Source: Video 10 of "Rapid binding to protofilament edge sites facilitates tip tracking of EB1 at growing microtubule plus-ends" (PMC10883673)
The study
The authors combine computer simulations, assays with purified proteins and live-cell imaging to ask how the protein EB1 localises to growing microtubule plus-ends, and whether its binding to incomplete sites at exposed protofilament edges plays a part. As a tool they use DARPin D1, a synthetic protein that binds exposed protofilament-edge sites and whose binding site partly overlaps that of EB1.

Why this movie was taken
It is the DARPin condition of the live-cell test; Video 9 is the untransfected counterpart. LLC-PK1 cells (pig kidney epithelial line) stably expressing EB1-GFP (green) were transiently transfected for about 16 h with TurboRFP-P2A-DARPin, which makes unlabelled DARPin plus separate RFP to identify transfected cells. Only a green channel is visible. Single panel, 100 x 100 pixels, laser scanning confocal, 100x oil objective, about 0.16 µm per pixel. The printed clock runs from 0 to 170 s, about 2 s per distinct frame (inferred from the frame count). Scale bar 5 µm.

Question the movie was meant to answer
How is EB1-GFP distributed, and how does it behave over time, in a living cell expressing DARPin?

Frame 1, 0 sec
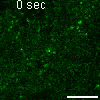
In this pig kidney epithelial cell, microtubules grow by adding GTP-tubulin at their plus-ends, and EB1-GFP reports where that growth is happening. EB1 is known to bind between protofilaments, favouring the young, GTP-like lattice behind the tip and falling off within seconds as the nucleotide state matures, so a growing end normally carries a short moving comet. Complete sites are four-tubulin pockets in the closed lattice. A tapered, ragged tip also exposes protofilament edges, where the pocket is only half built and EB1 could enter more easily, though it would be held more weakly. DARPin D1 should occupy those edges and partly block EB1, so this cell asks how much tip loading depends on them.

At the start, EB1 is concentrated at about a dozen clear spots and a few short streaks, mostly under about 1 µm long, above a diffuse haze that is probably soluble EB1-GFP. No long microtubules are decorated, so EB1 has not shifted visibly onto the older lattice. The streaks are probably plus-end comets, but a single noisy frame cannot show that they move. Small tips would fit DARPin competition, but low EB1-GFP expression or fewer growing ends could look the same. So could slower growth caused by DARPin itself, because a tandem form of D1 reversibly caps plus-ends in vitro [PMC11588424]. The untransfected cell is the needed comparison.

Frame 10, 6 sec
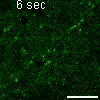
EB1 keeps turning over at scattered sites, and this interval gives only tentative evidence of growing ends. The best candidate is a short streak just below the middle of the field. Its leading end shifts by roughly 0.6 µm in 6 s, mostly between 2 and 4 s, and fainter signal lies behind it. That is compatible with a plus-end adding tubulin while EB1 leaves the older lattice, but noise makes the speed unreliable.

Other EB1 sites do not advance steadily. A central spot dims and returns in nearly the same place, while others appear in only one frame. These could be brief or weak EB1 binding, ends passing through the focal plane, or noise.

Toward the upper right, EB1 forms a broken line about 2 µm long, clear at 4 s and still there at 6 s with no obvious advance. This qualifies the first note: some EB1 may extend beyond compact tips. It could mark weakly decorated lattice, or several ends along neighbouring microtubules. Neither establishes a DARPin effect.

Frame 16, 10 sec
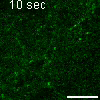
EB1 holds its position at several sites, so evidence for growth is still thin. The best comet candidate, just below the middle, advances only about 0.2 µm from 6 to 10 s and dims at 10 s, though its EB1 is still there. Its plus-end may be growing slowly, or may be leaving the focal plane. A site to its left and another further below stay within a few tenths of a micrometre for 4 s, the lower one brightening at the end.

The broken EB1 line toward the upper right persists, dimmer by 10 s, with beads along its path spanning about 4 µm. Its rear bead edges forward by roughly 0.2–0.5 µm while the bead ahead of it hardly moves. Several slow ends following one another along a bundle would give such a line, as would sparse EB1 on one microtubule's lattice. DARPin blocking tip edges could leave EB1 spread this way, but this cell alone cannot show it.

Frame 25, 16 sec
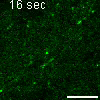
EB1 now tracks several growing plus-ends over four consecutive frames. The brightest bead in the upper-right line advances along it by about 0.8 µm in 6 s and compacts into a short streak by 16 s. A spot near the centre moves about 0.8 µm in roughly the same direction and brightens sharply in the last frame. The site just below it, the comet candidate from the earlier notes, creeps about 0.6 µm more and lengthens, so its dimming at 10 s was not the end of growth. Another site below stays put as it fades, so this is not cell drift. Their shared heading suggests aligned microtubules.

The upper-right line therefore contains at least one advancing end, and a fainter bead ahead, which gains about 0.4 µm, is probably another; sparse lattice binding may add to it. At roughly 0.1–0.15 µm/s, the faster ends are probably somewhat slower than usual for epithelial cells. EB1 can therefore still load onto some tips, perhaps through complete lattice sites or incompletely blocked edges. Their mostly weak signal fits partial DARPin competition but does not prove it.

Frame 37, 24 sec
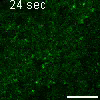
Slow growth continues at the upper-right ends, although EB1 at them dims. The end that had been advancing covers about 0.4 µm from 16 to 24 s, roughly half its earlier pace, and its EB1 weakens at 22 s but is compact again at 24 s. About 1 µm ahead, the other bead brightens at 22 s and also edges forward, so two ends are probably following one another along the same bundle. A site near the bottom advances roughly 0.6 µm from 18 to 24 s, unevenly, and one near the top edge creeps in the same direction.

Growth elsewhere is interrupted. The central end gains at most about 0.4 µm before dimming at 22 s, and the streak below it is gone by 18 s. EB1 persists for 8 s at a nearly fixed site just below the middle, perhaps a paused end or local lattice binding. Fading EB1 could mean slowed tubulin addition and cap loss, weaker loading with DARPin on tip edges, or exit from focus. No clear shrinkage is visible, since EB1 does not mark shrinking ends.

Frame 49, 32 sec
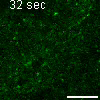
Slow plus-end growth continues toward the upper right while EB1 dwells at fixed sites elsewhere. The two ends of the beaded line advance about 0.6 and 0.5 µm in 8 s, roughly 0.06–0.08 µm/s, still about 1 µm apart. With another bead behind them they make a line several micrometres long by 32 s, which therefore looks more like a file of ends on a bundle than sparse lattice binding. The rear end's EB1 weakens and recovers along the way, so its dimming was flicker, not loss of the cap. Another end, near the top right, advances about 0.6 µm along the shared heading, mostly by 28 s, then slows and dims.

Individual EB1 molecules stay on microtubules for only a second or less in other work, so a lasting spot implies that the site persists while molecules exchange. The spot just below the middle holds within about 0.4 µm, extending its stay to roughly 16 s, and the upper of two sites below it stays put. A paused end that keeps a small cap, or a local lattice defect, could do this. The lower of the two creeps about 0.5 µm forward, so it is probably a slow end. Whether DARPin slows or weakens any of these remains open.

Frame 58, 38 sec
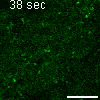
Slow plus-end growth continues along the upper-right bundle. Its beaded line carries at least three EB1 sites that take turns being brightest: the maximum falls about 1.8 µm back by 36 s, then appears 1.3 µm forward by 38 s, too far for one growing end. Followed separately, the end tracked since early in the movie gains about 0.5 µm in 6 s, the one ahead about 0.2–0.3 µm, and the rear site about 0.3 µm. EB1 occupancy flickers, but the ends beneath it keep moving slowly. A faint site near the top also edges forward about 0.6 µm, mostly after 36 s.

Elsewhere, EB1 loads and unloads at places that barely move. Below the middle of the field, the upper of the two sites brightens sharply at 34 s, stays bright at 36 s and fades by 38 s, shifting about 0.4 µm along the shared heading. A slow end that briefly regains a GTP-like cap could do this, as could a change of focus. A site near the lower left holds its position, as it has since the start. Brief, weak loading fits DARPin competition, but noise could contribute.

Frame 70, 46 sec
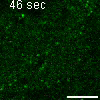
Slow growth continues at the upper-right end, while EB1 elsewhere reloads at nearly fixed sites. The end tracked since early in the movie gains about another 0.5 µm from 38 to 46 s, with weak EB1. In the upper left, EB1 brightness alternates between two sites about 0.6 µm apart, so following the brightest one would wrongly suggest a single end darting sideways. Followed separately, the left site creeps no more than about 0.3 µm. The right one barely advances until 42 s, then appears about 0.5 µm farther on and much brighter at 46 s. A paused end rebuilding its GTP-like cap could do this, although the last step could also be a new binding site.

The lower-left site stays put, bright through 42 s and then much dimmer at 44 s without disappearing. A short streak below the middle persists with little net movement, and a spot just above the middle stays in place from 40 s. Such recurrence is unlikely to be pure detector noise and fits stalled ends or local lattice defects. DARPin could weaken tip loading, but these frames cannot separate that from slow growth.

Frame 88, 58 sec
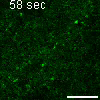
Slow growth continues at a few ends while EB1 dwells at other places for long stretches. The upper-right end advances about 0.6–0.7 µm from 46 to 54 s, then fades near the cell's upper-right corner; it has been followed for about 50 s and 4 µm, near 0.08 µm/s, so an end can keep adding tubulin steadily on a small, flickering EB1 load. Near the centre, another end moves about 0.6 µm from 48 to 58 s, toward where EB1 sat at 46 s, suggesting a revisited microtubule. Toward the upper right, one EB1 site brightens from 54 to 58 s while shifting roughly 0.4 µm, a tentative new growing end.

The site just below the middle, the upper-left pair's brighter site and one near the lower left each keep EB1 for most of these 12 s within about 0.5 µm. When growth stops, EB1 normally disappears within several seconds as GTP hydrolysis ages the cap. Such dwells therefore suggest renewed GTP-like sites, perhaps lattice repair or ends barely growing while held in place. The lower-left site has been occupied since 0 s, which is hard to explain by one cap. DARPin's role remains untested here.

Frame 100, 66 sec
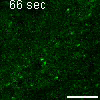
Several EB1 sites creep forward together along the shared heading, so many plus-ends here are growing slowly rather than stalled. The clearest, low in the field, advances about 0.7 µm in 8 s in small successive steps, roughly 0.1 µm/s. The central end continues for another 0.6–0.7 µm, and new sites near the top and the lower right each gain about 0.4–0.5 µm from 62 to 66 s. Even the long-lived site just below the middle inches about 0.4 µm. The lower-left site holds still through 64 s, which argues against cell drift.

A slow end adding just enough GTP-tubulin to keep a short cap would hold a compact EB1 spot, as seen here. Others are short-lived: the bright upper-right site advances about 0.7 µm by 62 s while losing EB1, and the upper-left site vanishes by 60 s. Weakened tip loading by DARPin would fit the small, flickering spots, but slow growth alone would also shorten comets.

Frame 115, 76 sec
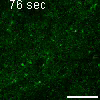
EB1 tracks several slowly growing plus-ends for 6–10 s. Toward the right, one compact spot advances about 1 µm in 10 s, brightest at 70 s and barely detectable at 74 s. Another near the bottom covers about 1.4 µm along the shared heading, dropping out at 68 s and faint at 74 s. Both resume farther along the same line, so an end can probably keep growing while its EB1 flickers. Those gaps would fit weak loading with DARPin on protofilament edges, but few photons or small focus changes could produce them too.

A site near the top appears to move faster, about 1.9 µm by 72 s, though nearly half of that falls in one 2 s step and its linkage is less certain. Not every site travels: beside a slow creeper toward the upper right, another holds within about 0.3 µm from 70 to 76 s.

The long-lived site below the middle disperses after 66 s and is nearly gone by 74 s, so its EB1-binding sites were not permanent. New bright spots to its left at 76 s are too recent to call growth.

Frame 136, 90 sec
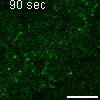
Slow plus-end growth continues, and two ends give convincing long runs. On the left, an EB1 spot advances about 1.7 µm along the shared heading from 78 to 90 s, roughly 0.14 µm/s, dimming at 88 s and brightening again at 90 s. Low in the field, the end followed near the bottom in the last note keeps going along the same line for about 2 µm from 76 to 90 s at a similar pace, faint at 86 s and weakening again by 90 s. Both stay compact, so tubulin addition can probably continue while the number of EB1 sites fluctuates. Slow growth would itself keep the GTP-like zone short, and DARPin could further weaken loading.

Other sites behave differently. A lower-left site holds EB1 within about 0.3 µm for all 14 s, as it has since the start of the movie, so these advances are not cell drift. The pair that appeared at 76 s barely moves, and one member is lost by 80 s, so neither was a new run of growth. In the upper left, beads at 88 s become a broken line about 1.5 µm long at 90 s, perhaps sparse lattice binding or a trailing comet.

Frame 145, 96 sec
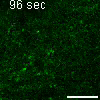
Slow plus-end growth continues at a few ends, while many sites lose EB1. In the lower left, the brightest EB1 spot advances about 0.9 µm along the shared heading by 94 s, roughly 0.2 µm/s, then nearly halts by 96 s. EB1 is still bright there, so its GTP-like cap has probably not yet matured.

The leading bead of the upper-left broken line advances about 0.6 µm in 6 s, while the line joining it to the bead behind is gone by 92 s, leaving only a faint spot there. This favours a slow end ahead of a separate weak site over a continuously decorated lattice. Ahead of it, another site moves about 0.5 µm from 92 to 96 s.

Near the centre, EB1 builds at two neighbouring sites by 92 s that then part: one stays put while the other advances roughly 0.8 µm along the shared heading by 96 s, so at least one is a growing end. Towards the lower right, a bright spot fades almost in place. Weak loading with DARPin could make such visits brief, but the wider dimming at 96 s could also reflect a focus change.

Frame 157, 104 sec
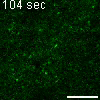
Slow plus-end growth continues, with EB1 following the ends intermittently. Near the centre, the end that separated from its neighbour carries a compact EB1 spot by 100 s and advances about 1 µm along the shared heading from 96 to 104 s, roughly 0.12 µm/s, leaving the stationary site behind. At 102 s fainter EB1 trails back from it, as expected for a comet losing EB1 from older, GDP-rich lattice.

The lower-left end that I said had nearly halted moves on by about 0.7 µm, then loses clear EB1 at 104 s, so that was only a brief pause. In the upper left, a separate site creeps about 0.5 µm over 8 s while remaining dim, whereas the bead behind it is gone by 102 s.

Low in the field, a site brightens sharply at 100 s and then holds within 0.2 µm, so EB1 brightness does not track growth rate closely here. DARPin could destabilise loading, but brief cap changes or focus would look similar.

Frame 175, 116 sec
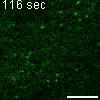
Slow plus-end growth continues in places, and one end toward the upper right now gives a long track. Its EB1 spot, faint at 104 s, advances in small steps for about 1 µm by 116 s, roughly 0.09 µm/s, brightening at 108 and again from 114 s. It moves across the shared heading, so the aligned microtubules are not the only growing ones.

Elsewhere EB1 dwells or revisits. A site on the left keeps EB1 within about 0.4 µm from 104 to 114 s, then has a second bead just ahead. The bright site low in the field loses EB1 by 106 s and briefly regains it at 112 s in the same place, suggesting a persistent end or lattice defect.

The central comet loses its compact EB1 by 106 s. Cap loss and shrinkage could cause this, but so could focus, because many sites dim together before several brighten near the top right by 116 s. DARPin's contribution remains unresolved.

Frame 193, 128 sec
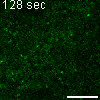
Slow plus-end growth continues, with three ends moving along the shared heading while their EB1 flickers. Above the centre, one end advances about 1.1 µm in 12 s, roughly 0.09 µm/s. Its EB1 is weak from 118 to 122 s, brightens at 124 s and fades again, yet the end keeps a nearly even pace. Low in the field, another end gains about 0.85 µm despite a gap near 122 s. Tubulin addition can therefore probably continue while few EB1 molecules are bound.

The left pair now separates. The bead ahead advances about 0.6 µm by 122 s, so it was probably a growing end. The site behind it holds within about 0.2 µm until 124 s, brightest at 120 s, then weakens, which again argues against drift.

Many sites are faint around 122 s, so focus may contribute, but the brightening at different times also suggests local changes in EB1 binding. Competition from DARPin at tip edges could cause such weak loading, as could a small GTP-like cap at a slow end.

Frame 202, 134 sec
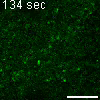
Slow plus-end growth continues, and one end now briefly carries a fairly strong EB1 comet. Left of and just below the middle, diffuse EB1 at 130 s shifts about 0.5 µm along the shared heading, mostly by 132 s. By 134 s it has become a bright streak about 0.7 µm long, although the end has barely moved further. Its GTP-like zone may have lengthened, or it may have come better into focus or alignment. So EB1 can still load well at some site here, and any DARPin block is incomplete. A neighbouring EB1 site holds within about 0.1 µm from 130 to 134 s, ruling out drift.

Toward the lower right, two ends each gain about 0.5 µm in 6 s (roughly 0.08 µm/s), one nearly invisible at 132 s. Below them, the brightest spot at 134 s lies off its neighbour's path and better matches a separate faint site, so it is no jump. The bright upper-right site stays put, then loses most EB1 by 132 s.

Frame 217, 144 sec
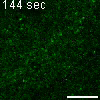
Slow plus-end growth continues, and EB1 follows the ends only in bursts. The clearest is toward the lower right, one of the two ends in the last note. From 134 to 144 s it advances about 1.1 µm along the shared heading, roughly 0.1 µm/s. Its EB1 is bright through 140 s, weaker at 142 s and faint at 144 s. Toward the upper right, another end gains about 0.7 µm from 136 to 144 s with fluctuating EB1.

The strong comet I highlighted left of the middle shrinks to a small spot by 136 s, has no clear EB1 at 138 s, then returns about 0.5 µm farther on at 140–142 s. This weakens my suggestion that its GTP-like zone had lengthened; a brief burst of binding or better focus fits as well. Rapid EB1 exchange would let occupancy collapse and recover without shrinkage.

A neighbouring site to its left holds within about 0.3 µm through 142 s, and another upper-right site reappears in place, so EB1 still reloads at near-stationary sites. Many spots are weak at 144 s, partly perhaps from focus. Weak loading with DARPin remains plausible but untested here.

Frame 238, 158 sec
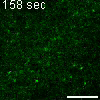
Slow plus-end growth continues, and several ends keep adding tubulin even as EB1 elsewhere comes and goes. Toward the lower right, the lowest end carries a compact EB1 spot about 1.1 µm along the shared heading in 14 s, a nearly even 0.08 µm/s, and brightens as it goes. A neighbour gains about 0.85 µm on a fainter, interrupted track. Below the middle, the comet from the last two notes resumes on the same line, advances about 0.7–0.9 µm from 146 to 154 s, and has no clear EB1 by 156 s, as expected if its GTP-like cap matured or it left focus. It has then run about 2 µm since 130 s with repeated gaps in EB1, so the gaps did not end its growth. The upper-right end also gains another 0.5–0.6 µm by 152 s.

EB1 also reloads with little net movement at a faint site left of that comet, and a low site holds its EB1 from 146 to 148 s before losing it.

Several spots that were weak at 144 s sharpen together at 146 s near their previous positions, so much of that dimming was probably focus or noise, not cap loss. EB1 therefore still marks growing ends with DARPin present, although mostly weakly; how much DARPin reduces loading needs the untransfected cell.

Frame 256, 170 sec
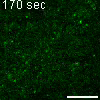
Slow plus-end growth continues to the end of the movie, still with flickering EB1. Near the top right, one end carries a compact EB1 streak about 0.7 µm along the shared heading from 160 to 166 s, roughly 0.12 µm/s. Toward the lower right, two neighbouring ends gain about 0.8 and 0.6 µm by 166 and 168 s, with gaps in their EB1, while the lowest end, steady in the last note, stops advancing and fades.

The bright spot low on the left edges about 0.65 µm sideways by 168 s, then loses EB1. A site to its left stays within 0.2 µm despite near loss at 168 s, in the same place where EB1 sat for most of the first 100 s, again arguing against drift. New bright spots toward the upper right at 170 s are too recent to call growth.

Overall, EB1 still recognises growing ends in this cell and follows some for tens of seconds, but in small, flickering accumulations. That fits DARPin partly blocking edge sites. It would also fit DARPin slowing the ends themselves, or simply slow growth and low signal, which this movie alone cannot separate.

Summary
Microtubules in this cell grow by adding GTP-tubulin at plus-ends. EB1-GFP binds the young lattice there, exchanges quickly, and leaves as the lattice matures. DARPin should cover exposed protofilament edges and partly block EB1 entry at ragged tips; a tandem form of D1 also caps plus-ends reversibly in vitro [PMC11588424], so it may slow growth directly.

From 0 s, EB1 formed about a dozen clear spots and short streaks above a diffuse, probably soluble pool. Slow plus-end growth ran through the whole movie, mostly at about 0.06–0.12 µm/s along one shared heading. A file of ends crept along an upper-right bundle from the first seconds, one of them for about 4 µm (4–54 s). Other long runs were at the centre (48–68 and 88–104 s), on the left (70–92 s), near the bottom (66–90 s), left of the middle (126–154 s) and toward the lower right (88–168 s). EB1 often faded and then returned farther along the same path, as the brighter comet of 134 s did. Other sites stayed still, which excludes drift; a lower-left site held EB1 for about 100 s. There was no lasting trend by 170 s.

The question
Largely answered for this cell. EB1-GFP is mostly diffuse, with sparse, compact spots and few comet-like streaks. Over time these spots follow slowly growing ends with flickering occupancy, or dwell in place, so any block of tip tracking is incomplete.

In the untransfected cell of Video 9, analysed the same way, EB1 makes more spots (about 16 against 11 per frame) and longer ones (median about 0.76 against 0.62 µm). Far more of its lasting tracks travel beyond 0.6 µm (131 of 157, against 61 of 108), and faster (median about 0.10 against 0.08 µm/s). Gaps are fewer (about 6% of frames within a track, against 11%).

That is the direction expected if DARPin weakens tip loading, but it is one cell each, and the haze is also dimmer here. Relative to that haze the brightest spots stand out about equally in both cells, so expression or detector settings may explain part of it. Slower growth itself shortens comets, and focus and noise contribute. At 2 s intervals, faster, dim comets could be missed or wrongly linked, so speeds may be biased low.

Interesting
1. Some ends keep advancing while EB1 fades (66–76, 116–128 and 134–142 s). Tubulin addition may continue with few EB1 molecules bound. Confidence is moderate, since focus could cause gaps. Faster TIRF imaging with labelled tubulin would test it.

2. Some sites hold EB1 with little movement for 10 s or more, the lower-left one for about 100 s and again late in the movie. They could be blocked or anchored ends, or repaired lattice exposing GTP-like sites; a bright non-microtubule structure is also possible. Confidence is high that the sites persist, low about their identity. Labelled tubulin would separate ends from lattice, and photobleaching would test EB1 exchange.

3. The beaded line toward the upper right (clear at 32 s) is mainly several ends growing one behind another along a bundle, each slowly, rather than EB1 spread on old lattice. Confidence is fairly high for at least two ends, because their paths stay separate over tens of seconds; some weak lattice binding between them is not excluded. Whether DARPin slows these ends by capping, or only weakens EB1 loading, could be tested by tracking labelled tubulin at different DARPin levels against RFP-only cells.

